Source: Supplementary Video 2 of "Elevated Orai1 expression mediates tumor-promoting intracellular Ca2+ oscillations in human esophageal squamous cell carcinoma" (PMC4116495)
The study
The authors examine the store-operated calcium entry channel Orai1 in human esophageal squamous cell carcinoma (ESCC), using patient tissue, cultured cell lines and mouse xenografts. They compare calcium signalling in ESCC cells with that in non-tumorigenic epithelial cells.

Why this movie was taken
To record intracellular calcium in live, most likely untreated, KYSE-150 cells (a human ESCC line). Cells were loaded with the calcium indicator Fluo-4-AM (3 µM; brighter when calcium rises) and filmed in phenol red-free culture medium at 37 °C and 5% CO2, with a 20x objective (NA 0.75). Single panel, shown in pseudocolour, apparently from dark blue (low signal) through green and yellow to red (high); no colour key is given. 26 frames; no clock or scale bar is visible, and the frame interval is not stated.

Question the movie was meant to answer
What does intracellular calcium do over time in individual cells of this line under culture conditions?

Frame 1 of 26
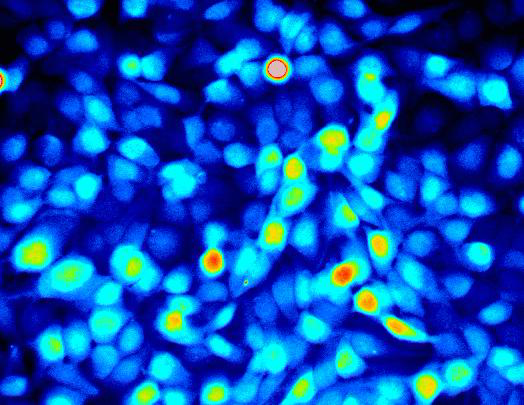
KYSE-150 cells, a human esophageal squamous carcinoma line, form a crowded sheet of polygonal and spindle-shaped cells, and each cell sets its own cytosolic calcium through opposing fluxes. From other work, growth factor or ATP signalling makes IP3, which opens receptors on the endoplasmic reticulum. As that store empties, STIM1 gathers beneath the plasma membrane and opens Orai1, letting calcium enter from the medium. SERCA pumps then refill the store while plasma-membrane pumps expel the rest, and repeated cycles can produce oscillations. The movie asks whether these cells, probably untreated, cycle like this on their own in culture medium.

At this moment the cells do not share one calcium level: most give low to moderate Fluo-4 signal, while a scattered minority is much brighter, often beside dim neighbours. That would fit cells caught at different phases of independent activity, but Fluo-4 brightness also follows dye loading and cell thickness, so one frame cannot separate a calcium spike from a steadily bright cell. The signal peaks over cell centres, probably because the cell is thickest there and the dye also enters the nucleus. One saturated, perfectly round cell may be dying, with lost calcium control, or rounded for division. Only change over time will identify active signalling.

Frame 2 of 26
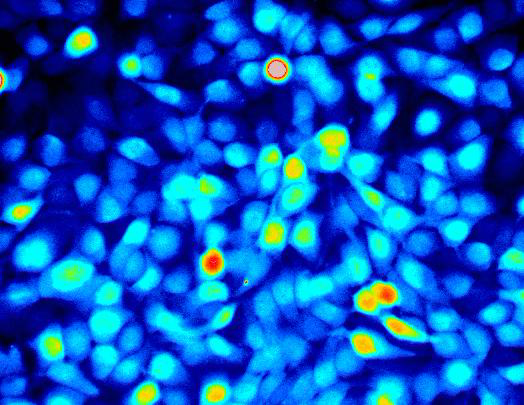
Individual KYSE-150 cells are now raising and clearing cytosolic calcium on their own schedules. Within one interval, a moderately bright cell near the upper left edge and a nearly dark cell at upper right both gain Fluo-4 signal, while several of the brightest cells in the lower half fall back to the level of their neighbours. Cells change in opposite directions while largely holding position, so bleaching, focus drift or a shared stimulus cannot explain it. Dye loading would not reverse this fast either, so these are probably real calcium transients.

Most likely, spiking cells release stored calcium and admit more through the plasma membrane, then SERCA and plasma-membrane pumps clear it; this movie cannot separate these sources. A newly bright cell beside an already bright one is not enough to show spread through gap junctions. Other bright cells barely change, including a central chain, so they may have sustained calcium or simply more dye. The saturated round cell also stays saturated, which hides any fluctuation.

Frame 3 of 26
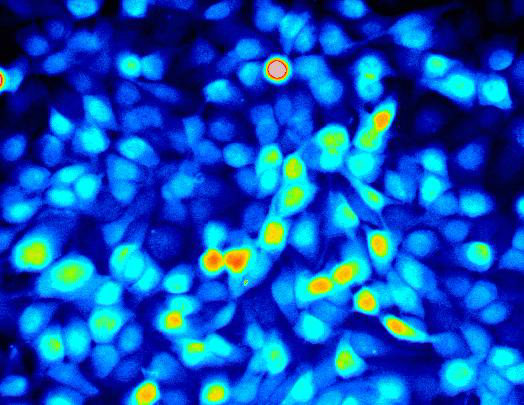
KYSE-150 cells now repeat themselves: the active set looks more like that of two frames ago than like the last one. Several cells that were bright at the start and then cleared are bright again, including an elongated cell at upper right of centre, one of the large left-side cells and a lower-left cell. Cells that rose last interval fall instead, the upper-left one almost to background. High-low-high in so many cells is the first sign of repeated cycling: store release and entry, then clearance by SERCA and plasma-membrane pumps, then refilling, all within about two frames. Such cycles lie at the limit of this sampling, so peaks may be missed and faster cycles could be aliased.

Not every spike is a repeat. In the lower right, one of two adjacent cells refires while its partner rises for the first time, as does a neighbour of the bright cell left of the central chain. Small groups at left brighten as a central-left cluster dims, but with this many cycling cells chance is plausible, and no travelling front is visible. In the lower-right touching pair, one cell falls while its partner stays high, so any coupling is not obligatory. Beside the chain's lower end a neighbour dims, a genuine transient there.

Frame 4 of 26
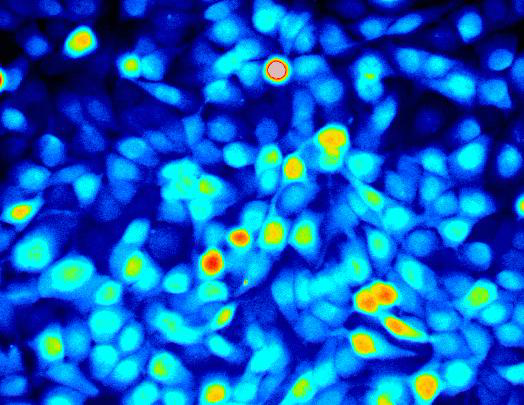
KYSE-150 cells swing back to the set active two frames ago, so much of the sheet is alternating rather than recruiting new cells. The upper-left and far-left cells that rise sharply now are the same two that spiked in frame 2 and then cleared, and one member of the lower-right touching pair and a cell below the pair also fire for the second time. Meanwhile the two adjacent lower-right cells that were high last interval and the elongated cell at upper right of centre clear. Beside the central chain, the neighbour that dimmed is bright again. Each of these cells must reload releasable calcium between spikes, probably through SERCA refilling with calcium entry replacing what was lost.

One chain member falls from high to low, so heavy dye loading cannot explain its earlier brightness; others in the chain stay high and remain ambiguous.

Left of centre, several contiguous cells brighten together as a cluster above them and to the left dims. Gap junctions or released ATP could link them, but neighbours that happen to share a two-frame rhythm and phase would look the same, and no front is resolved.

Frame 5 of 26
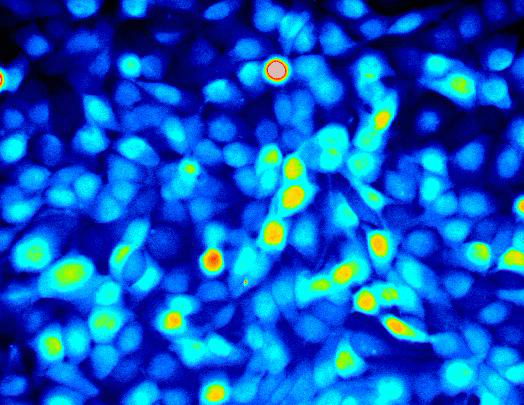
KYSE-150 cells alternate again: both left-side cells that rose last interval have cleared, the upper one to near background and the far-left one to its neighbours' level, while cells last bright in frame 3 refire. The elongated cell at upper right of centre is high for the third time in five frames, and two touching lower-right cells and a lower-left cell also return; a cell near the right edge spikes newly. With rises and falls about equally common, release and entry across the sheet are probably balanced by SERCA and plasma-membrane pumps.

In the central chain, the cell flanked by two persistently bright ones rises sharply, while the bright pair above and to the right falls. It was moderately high in frames 1 and 3 and lower in 2 and 4, so this stronger spike continues its own two-frame cycle. Calcium or IP3 from its bright neighbours is not needed to explain the timing.

The contiguous cluster left of centre largely dims together, leaving one small cell brighter. Its paired rise and fall is compatible with local coupling or with a shared phase, and overlapping cells are hard to separate here.

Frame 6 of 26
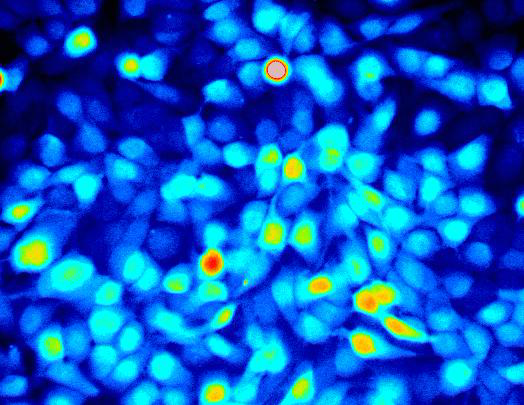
KYSE-150 cells swing back once more toward the set active in frame 4, with the upper-left, far-left and lower-right cells that cleared last interval bright again. The central chain shows how independently neighbours clear calcium within this rhythm: the chain cell that spiked last interval drops to low signal while the bright cells on either side stay high. Its transient probably ended as release and entry fell below pump capacity. A neighbour beside the chain's lower end rises for the third time as that cell falls, so the two run on separate cycles, and no front links them.

Right of centre, one member of last interval's spiking pair clears as the other climbs further, and the bright cells near the right edge mostly subside. Near the upper left, two touching cells rise together, as coupling or chance would predict, while several cells below them fall to very low signal.

Left of centre, the small bright cell dims as adjoining cells brighten. That offset weakens the reading of the cluster as a unit rising and falling together; staggered or independent cycles fit at least as well.

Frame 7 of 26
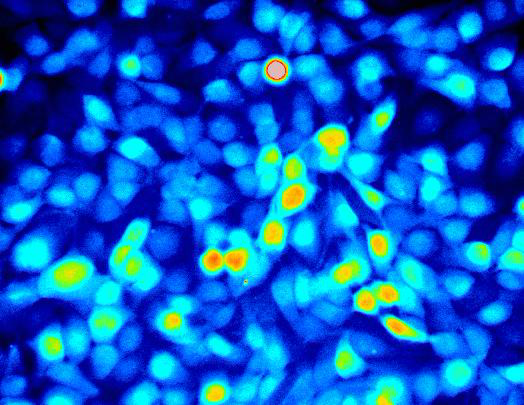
KYSE-150 cells continue cycling, and the central-chain cell that spiked two frames ago and then cleared is strongly bright again between its persistently bright neighbours. It has now been high in frames 1, 3, 5 and 7 and lower between, so it keeps rebuilding enough releasable calcium for another spike, probably through SERCA refilling supported by entry such as Orai1. The neighbour just right of the chain's lower end falls meanwhile; it has run in the opposite phase since frame 2, so the group is not firing as one.

Near the upper left, the touching pair that rose together now falls together, one almost to background and the other only partly, as loose coupling or coincidence would allow. Several very dim cells below them brighten modestly, so their low signal was not simply poor dye loading. Farther down, three contiguous cells rise together, and a cell beside a persistently bright one left of the chain spikes. Local coupling could produce these clusters, but so could cells sharing a phase, and no front is resolved. The contiguous group left of centre mostly dims while one cell below it rises.

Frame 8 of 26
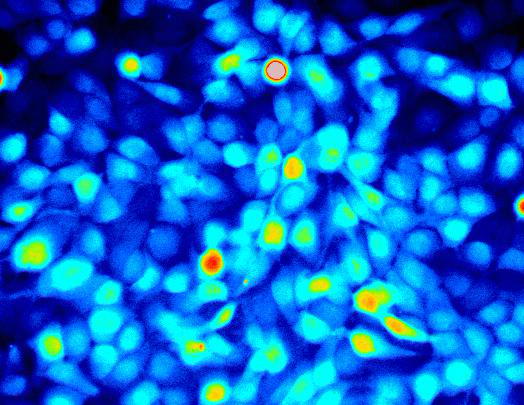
KYSE-150 cells keep their alternation: the central-chain cell drops back to moderate signal, while the chain cell above it brightens and the one below stays high. Its reading has now alternated at every frame since the movie began. This fits a store that is repeatedly emptied and refilled by SERCA, probably sustained by calcium entry, but sampling this coarse could make a faster rhythm look like this. The neighbour to the right of the chain's lower end, which last fell as that cell rose, now rises as it falls, so the two are not synchronised.

The three contiguous cells at left that rose together now dim together. At least two of them have been higher in odd frames and lower in even ones, so a shared phase explains this as well as local coupling or a shared extracellular signal. Just right of them, in the touching pair left of the chain, one cell clears while its partner climbs near the top of the range, so contact alone does not match calcium between cells.

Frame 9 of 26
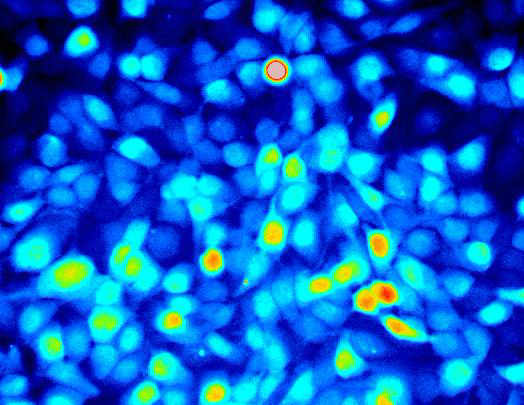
KYSE-150 cells keep spiking, and activity now gathers in the lower right. There, three nearby cells reach high Fluo-4 signal in the same frame: one joins a persistently bright touching partner, one lights up beside another bright cell, and the third lies just above them. Two of them have been high in most odd frames, while the partner of the touching pair earlier peaked in even ones, so a slip in one cell's cycle has brought it into step with the others. Drifting phases among separate oscillators would do this; local coupling or released ATP is also possible, but a cell below the group falls meanwhile and no front is resolved.

In the central chain, the cell that had alternated at every frame stays at moderate signal instead of spiking again. Its store may not have refilled enough, a peak may have fallen between frames, or its cycle may simply last a little more than two frames. The neighbour beside the chain's lower end dims again, continuing its two-frame rhythm.

At left, two adjoining large cells swap levels, one falling as the other rises. In a touching pair near the upper left, the bright member falls and the dim one rises to a similar level. Calcium or IP3 passing between partners would fit, but so would separate cycles.

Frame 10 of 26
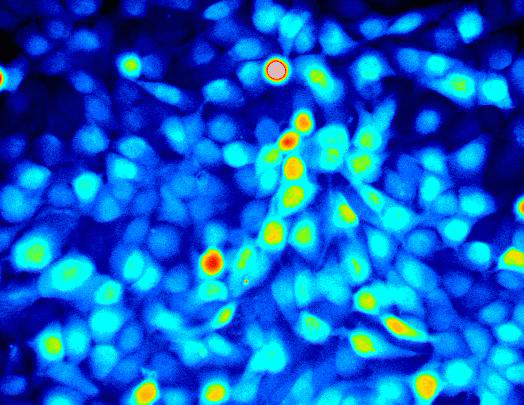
KYSE-150 cells along and around the central chain are now raising calcium together, the most extended local activation so far. Two small cells at the chain's upper end, dim in every earlier frame, climb to high Fluo-4 signal, so this is not simply their turn in a two-frame cycle; others beside the chain and to its right brighten more modestly. Shared ATP or gap-junction coupling could recruit such a group, but no front is resolved, and one chain-side neighbour stays only moderate.

Within the chain, the cell that had paused at moderate signal spikes again, three frames after its last peak instead of two. It has therefore kept refilling its stores, probably through SERCA supported by calcium entry. The neighbour beside the lower end rises with it this time, on its usual two-frame schedule, so the other cell's longer interval has brought the two into step.

In the lower-right group, all three cells that rose last interval clear, while one elongated cell below stays high. The contiguous cluster left of centre dims together, again compatible with coupling or a shared phase. In the upper-left pair, one partner rises as the other falls, so touching cells can still act separately.

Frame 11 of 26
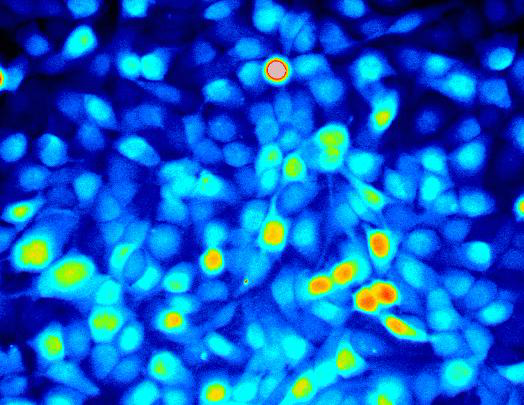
KYSE-150 cells end the chain activation as abruptly as it began, while a tight group in the lower right takes over. The two upper-end chain cells fall from near the top of the range to low Fluo-4 signal, and the repeatedly spiking cell clears along with its neighbour beside the lower end. The bottom chain cell stays high, so whatever recruited the group did not impose a common recovery; each cell probably clears according to its own release, entry and pump activity.

In the lower right, four cells rise sharply and an already bright one climbs further, next to the elongated cell that stays high. The three that spiked here two frames ago and then cleared are among them, firing again, probably from refilled stores. Recurrence at the same place is what neighbouring two-frame oscillators give once they share a phase, so it does not by itself favour coupling or released ATP, and no front is resolved.

Left of centre, the contiguous cluster that dimmed together brightens together. The two large left-side cells that earlier swapped levels now both rise, so that exchange was not a fixed relationship.

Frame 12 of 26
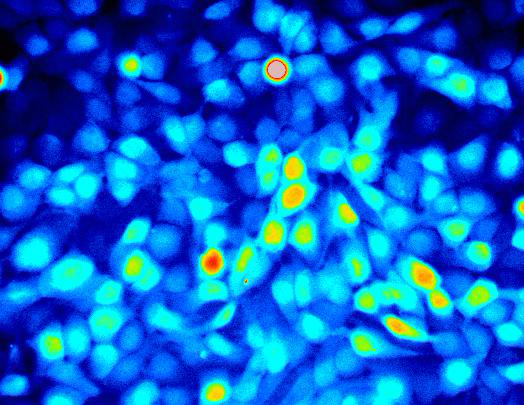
KYSE-150 cells bring the central chain up again, and its repeatedly spiking cell goes from low to high Fluo-4 signal two frames after its last peak. Apart from the three-frame gap before frame 10, its peaks have come every second frame, as a fairly regular rhythm a little longer than two frames would when sampled this coarsely; variable store refilling or IP3 supply could also stretch one cycle. The neighbour beside the chain's lower end rises with it, as it did at the last chain activation, so these two are in step for now. Yet the large two-lobed bright area just above and to the right dims meanwhile, so recruitment is selective.

In the lower right, the recently fired group clears to differing degrees: its left pair falls nearly to neighbouring levels, while the adjoining pair stays moderate. Three cells immediately to the right rise instead. A signal handed on through ATP or gap junctions would predict this, but one outward shift without a front could be coincidence.

At left, the two large cells fall together as a few contiguous cells above them brighten modestly. In the upper-left pair, one member rises while its touching partner dims.

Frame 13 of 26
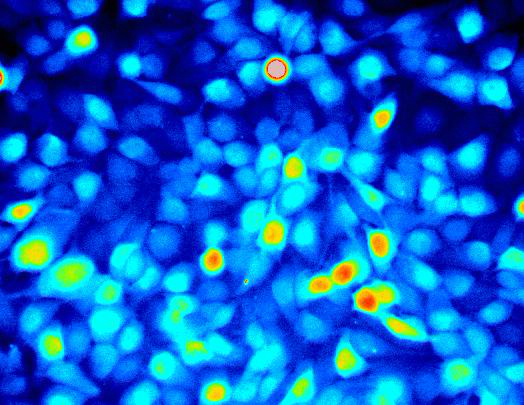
KYSE-150 cells shut down the central chain's activation again while a lower-right cluster refires. The repeatedly spiking chain cell clears from high to moderate Fluo-4 signal, and the neighbour beside the chain's lower end falls with it. They have risen and fallen together through two successive activations after running in opposite phases until the chain cell's one long interval. Two oscillators with slightly different periods would pass through such an alignment, so no shared trigger or coupling is needed, and the bright cells flanking the spiking cell stay high.

In the lower right, the adjoining pair that had stayed moderate climbs again, one member near the top of the range, so its partly cleared calcium was probably topped up by renewed store release and entry. The left pair, just to their upper left, and one cell above them spike from lower levels, while the three cells that rose on the right last time all clear. Activity therefore does not keep moving rightward, which weakens the idea of an outward-spreading signal.

At left, the two large cells rise together again as a small cell above them spikes, but the contiguous cells farther up mostly dim, so any shared activation is local.

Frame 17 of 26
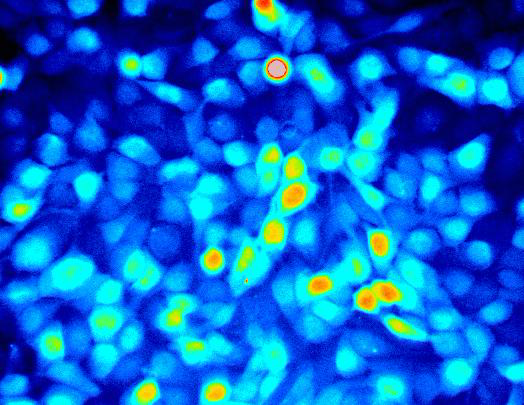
KYSE-150 cells keep cycling as sustained oscillators. The repeatedly spiking central-chain cell peaks in frame 14, falls to low Fluo-4 signal by frame 16 and peaks again now. Its peaks are two or three frames apart, as a fairly regular rhythm sampled this coarsely would look. The neighbour beside the chain's lower end, bright in every even frame since frame 2, brightens in frame 16 as this cell is dim, then falls as it spikes. Their alignment therefore did not last, as expected of separate periods.

In the lower right, the touching pair and the cell above it are high in frames 13, 15 and 17 and lower between, while the elongated cell below peaks in 14 and 16. Opposite phases argue against uniform brightness flicker and suggest repeated release, SERCA refilling and entry, though faster cycles could be aliased. The left pair, in step until frame 16, now splits: only one member refires. Coupling there is therefore probably weak.

At the upper edge, signal near saturation appears in frame 16 and persists in 17, with its peak shifted by about half a cell width. Overlapping cells may be releasing an unusually large load in turn, or a detached bright cell may be drifting past; two frames cannot decide.

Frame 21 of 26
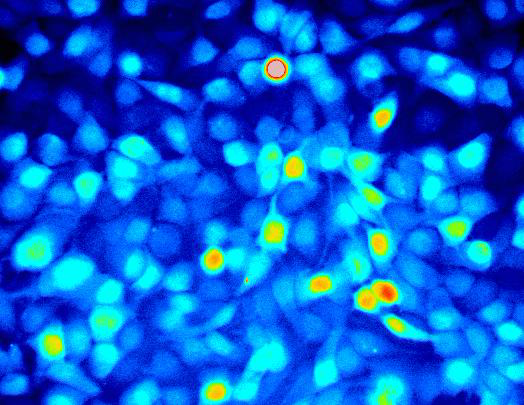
KYSE-150 cells sustain repeated calcium oscillations, and many hold a two-frame rhythm. The isolated bright cell at lower centre and the one above the lower-right pair are high in frames 17, 19 and 21 and low between; the elongated cell below the pair and two large left-side cells brighten more in 18 and 20, as does the neighbour beside the chain's lower end, which has kept this phase since frame 2. Repeated store release, SERCA refilling and entry, perhaps through Orai1, could sustain this. Widely separated cells run in opposite phases in the same frames while the saturated round cell's outline holds steady, so alternating illumination cannot explain the rhythm. The cycle is nevertheless close to the sampling limit, so the true period could be somewhat shorter or longer than it looks.

Other cells break the pattern: the central-chain spiker has a smaller peak in 20 and is low again by 21, and the bright region at the upper edge clears to its earlier level without refiring.

In the lower-right pair, only the right partner drops to low signal in 18 and 20; the left stays bright, so these touching cells no longer cycle as a unit.

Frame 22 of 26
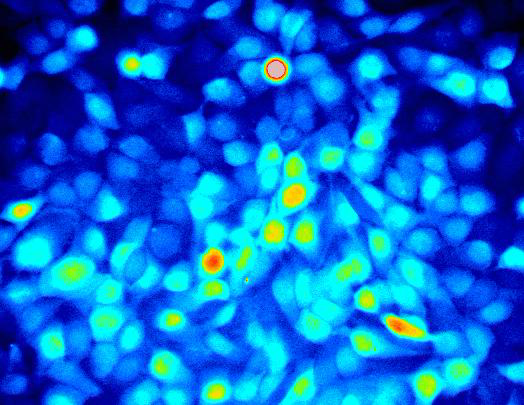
KYSE-150 cells keep oscillating, and the central-chain spiker fires again, rising from low Fluo-4 signal in frame 21 to high now, two frames after its smaller peak. The neighbour beside the chain's lower end rises with it, on its own two-frame schedule, while the chain cell just above falls, so any shared trigger acts selectively.

Several alternators keep their phase: the isolated lower-centre cell and the one above the lower-right pair clear, while the elongated cell below the pair peaks. The pair's right partner drops again as the left stays fairly bright. The two large left-side cells, however, now split, one rising as the other dims, which weakens the idea of coupling locking them together. Aliasing of somewhat faster cycles remains possible.

Farther up the left side, several adjoining cells fall together as a nearby far-left cell spikes from low signal. Coupling or a shared extracellular signal could explain the joint fall, but the spiking cell probably follows its own cycle of store release, entry and clearance.

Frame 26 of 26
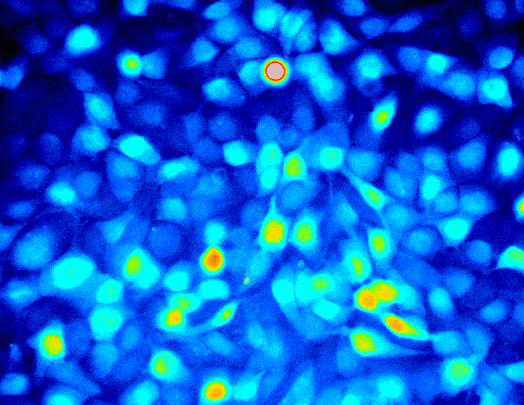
KYSE-150 cells are still oscillating as the movie ends, with little sign of stores running down: about as many cells rise per interval as before, though the swings in display level average roughly a tenth smaller than in the first half. SERCA refilling and calcium entry, perhaps through Orai1, are therefore probably keeping pace with release. The central-chain spiker, high in frame 22, fires again in 25 and is low by 26. Counting its moderate highs in frames 1 and 3, it has peaked eleven times, about 2.4 frames apart on average. That fits a fairly regular rhythm, though somewhat faster cycles could be aliased.

Rhythms slip even between close neighbours. The lower-right pair's right partner peaks in 23, stays low in 25 and fires in 26, while the two large left-side cells slip phase and peak together in 25. The neighbour beside the chain's lower end matches the spiker in 22 but is dim in 25, as expected of oscillators with separate periods and little coupling.

A few cells, such as the lowest in the chain, stay bright throughout and remain ambiguous. Without calcium removal or a channel blocker, this movie shows the oscillations but not whether they need Orai1.

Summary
KYSE-150 cells each set their own cytosolic calcium. From other work, IP3 releases stored calcium, emptying stores lets STIM1 open Orai1, SERCA refills the stores, and plasma-membrane pumps expel the rest. Fluo-4 reports only the resulting calcium level, so these steps are inferred.

In frame 1 most cells are low to moderate and a scattered minority is bright. From frame 2 onward cells rise and fall separately, and by frame 3 many that had cleared are bright again. Most of the sheet cycles this way: of 146 measured positions that changed clearly, 95 repeat most strongly every 2 to 2.4 frames, some high in odd frames and others in even ones. One central-chain cell peaks in frames 1, 3, 5, 7, 10, 12, 14, 17, 20 (smaller), 22 and 25, about 2.4 frames apart. Its neighbour beside the chain's lower end is high in every even frame, so the two drift in and out of step. Groups rise together around the chain in frame 10 and in the lower right in frames 9, 11, 13 and 15, but no travelling front is resolved. Cycling continues to frame 26 with slightly smaller swings, so release, refilling and entry are probably in balance.

No frame interval is given. In later recordings of this line the mean period was about 33 s (PMC8836083); if the rhythm here is the same, a frame would be roughly 14 s, but that is a guess.

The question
Calcium in most KYSE-150 cells here rises and falls repeatedly, with little rundown and mostly out of step with neighbours. The movie answers the question partly. Frames 1–4 show separate cells alternating, the central-chain cell shows repeated cycling throughout, and frames 22–26 show that it persists. Opposite phases in the same frames, and a steady saturated cell, exclude alternating illumination. True period and amplitude remain uncertain: cycles lie near the sampling limit, so somewhat faster ones may be aliased, and the brightest cell is saturated. Not every cell clearly oscillates. The companion movies change far less from frame to frame, though one holds a few cells that spike every 12 to 16 frames; their intervals and display ranges are unknown, so rates cannot be compared. Treatment is presumed absent, and this movie contains neither a blocker nor non-tumorigenic cells, so it cannot show that Orai1 drives the activity or that it is cancer-specific. From other work, the Orai1-pathway blocker RP4010 lengthens the period in this line (PMC8836083).

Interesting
1. A few cells stay bright throughout, most steadily the lowest chain cell. They could hold calcium high, or simply contain more dye or be thicker. Brightness alone does not mean steadiness, however: the compact bright cell left of centre is higher in every even frame than in the frames beside it. I am confident of both patterns, not of the cause of the steady signal. A ratiometric or genetically encoded sensor, with end-point calibration, would help.

2. Lower-right cells repeatedly fire in clusters (frames 9, 11, 13 and 15), yet touching partners separate later. Most of these cells were already cycling every two frames, and one shifted phase to join them, so independent rhythms passing through alignment are the simplest explanation. Across the sheet, cells about one diameter apart are scarcely more alike than distant ones. Weak gap-junction coupling or released ATP remains possible, especially for the two upper-chain cells that fire only in frame 10; confidence is low to moderate. Faster imaging, gap-junction blockers and apyrase would test it.

3. Cells stay in place: between the start and end of the movie, most regions shift by less than a tenth of a cell width, so apparent changes of shape come mainly from different overlapping cells lighting up. The recording is therefore probably short compared with cell migration, which fits intervals of seconds rather than many minutes. Confidence is moderate. Tracking nuclei with a second dye, at known intervals, would test it.

